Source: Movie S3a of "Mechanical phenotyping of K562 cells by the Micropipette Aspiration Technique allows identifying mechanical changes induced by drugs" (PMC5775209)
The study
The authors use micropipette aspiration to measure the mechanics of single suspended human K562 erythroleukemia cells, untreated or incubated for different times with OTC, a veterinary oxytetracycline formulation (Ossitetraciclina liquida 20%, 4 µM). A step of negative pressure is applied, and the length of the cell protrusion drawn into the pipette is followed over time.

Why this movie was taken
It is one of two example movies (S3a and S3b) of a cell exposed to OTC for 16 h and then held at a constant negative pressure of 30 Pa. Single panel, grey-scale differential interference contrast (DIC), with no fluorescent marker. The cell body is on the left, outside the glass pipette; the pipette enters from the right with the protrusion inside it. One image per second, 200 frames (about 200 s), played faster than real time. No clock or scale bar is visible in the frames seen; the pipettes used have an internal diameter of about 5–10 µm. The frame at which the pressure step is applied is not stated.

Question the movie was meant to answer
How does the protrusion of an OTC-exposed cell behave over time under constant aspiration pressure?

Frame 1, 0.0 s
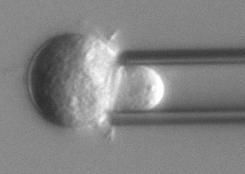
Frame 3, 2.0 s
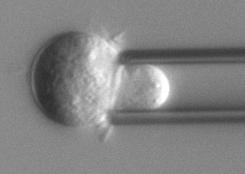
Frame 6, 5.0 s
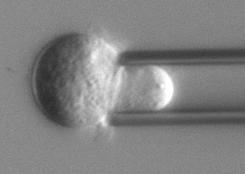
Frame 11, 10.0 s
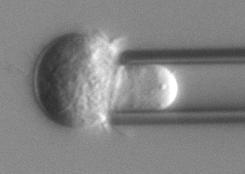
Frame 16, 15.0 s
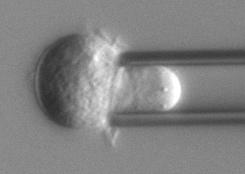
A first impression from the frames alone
Only the first advance decelerates; later advances run at nearly constant speed, giving a triangular waveform. Seen: the first advance is fast and then steadily slows. The second (about 71-117 s) and third (about 154-196 s) run at fairly even rates of a little under 1% of the bore width per second until a short stall. Retractions last about 33-37 s and advances a little over 40 s. Inference: the first phase looks like passive viscoelastic loading. The later strokes look like switching between two cortical states, high and low tension, as in a relaxation oscillator, rather than a sinusoidal response or a repeated elastic stretch.

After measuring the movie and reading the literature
Cell tongue swings are irregular, not clearly triangular
A cell tongue sucked into a glass tube first shoots in and slows down, then swings back and forth in uneven strokes that do not form a clear triangle wave, and the paper's supplement already plots what appears to be this same trace.

First, the limits. Two-state switching needs a tension or myosin readout, a pressure log and many cycles in many cells; none is available here. Only two smooth oscillators were filmed.

The tongue rushes into the pipette, slows, pulls back and repeats, with peaks near 32 and 117 s, troughs near 71 and 149 s and a last high near 196 s. These 8-23 px motions exceed the uncertainty in pipette position.

The first half of the claim holds. The opening advance slows about sixfold and fits a saturating curve far better than a line. Overall slowing from the start is seen in 4 of 5 tracked movies, including the untreated cell. It is ordinary creep after a pressure step, already described by the authors.

The second half holds in 1 of 2 later advances. The second advance is fairly even, about 0.8% of the bore per second, but ramp and half-cosine cannot be told apart once correlated residuals are allowed for; without that allowance, the ramp wins. Synthetic strokes confirm that the test can separate the shapes. The third advance speeds up from 0.25 to 0.42 px/s, yet also rejects a half-cosine. Three of four turns are rounded; the one at 150 s is sharp.

Evidence against my reading: triangles beat symmetric sines after 32 s and after 72 s when residual correlation is ignored, and the first retraction's cosine preference reverses under a noisy mouth correction. Evidence for it: from 20 s sine wins, and over the whole movie with creep the correlation-aware score favours sine. The waveform is therefore irregular, neither clean triangle nor clean sine.

In S3b both turns are rounded, the retraction is cosine-like and the later advance fades, though that stroke is cut short. Other published traces vary.

I prefer creep plus an irregular active oscillation. The cause is inferred: blebbistatin removes oscillation in three plotted cells, none shown to be this one. A relaxation oscillator remains possible, because it need not be triangular.

The trace appears to be in print as Supplementary Fig. S13 (black): timing agrees, and four of five landmark heights agree after scaling. The first trough misses by about 0.4 µm, and the figure says 12 h of drug, the movie caption 16 h. Its second run plateaus rather than making a clean triangle. Against the source paper, what is left as new is a stroke-by-stroke description of one cell, of low interest.

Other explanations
(1) Two-state tension switch / relaxation oscillator, about 25%. For: after 32 s and 72 s triangle fits beat symmetric sine by 18 AIC; turn at 150 s sharp. Against: 5 of 6 turns in S3a and S3b rounded, stroke 3 accelerates, S3b's later advance fades. Such an oscillator need not be triangular, so waveform cannot decide; tension was not measured.
(2) Pressure or pipette drift, about 5%. Against: vertical wall position stable; pressure logs flat in the paper's oscillating examples. Not excluded directly: axial reference is noisy and S3a's own log was not found.
(3) Bleb cycles, about 4%. Against: no sudden steps in S3a, while the same kind of tracking shows jumps in S2. Sub-resolution detachment cannot be excluded.
(4) Focus change, about 1%. A blur is visible near 158 s in the supplied frames, but the third advance began at about 150 s.

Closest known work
Nearest and opened: PMC5775209 (source). Same: what appears to be this trace is plotted; early creep, later oscillation and blebbistatin effect are reported. Left as new: only per-stroke speeds and fits. PMC9034637 (opened in passages): model of autonomous actomyosin oscillations with tension build-up and release; no aspiration in the passages read. Abstract openings only: PMC5865161 and PMC4759631 (Drosophila myosin oscillations), PMC10225623 (T-cell aspiration). Brugués et al. (source ref. 61) was not found by search and is known here only through the source text.

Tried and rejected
Mouth-edge subtraction as main drift correction: its noise rivals the effects, so used only as a check; stroke 1's slowing and stroke 3's curvature survive, retraction 1's cosine preference does not. Rear-edge tracking: failed after about 97 s as the detector jumped. Uncorrected global AIC as verdict: triangle wins from 32 s and 72 s, sine from 20 s, residuals correlated; reported, not used to decide.
TESTS STILL MISSING: many-cell stroke fits (only two smooth oscillators filmed); S3a's pressure log; a cortical marker or drug in this cell; a digitised overlay with S13; more cycles; S5 analysis.

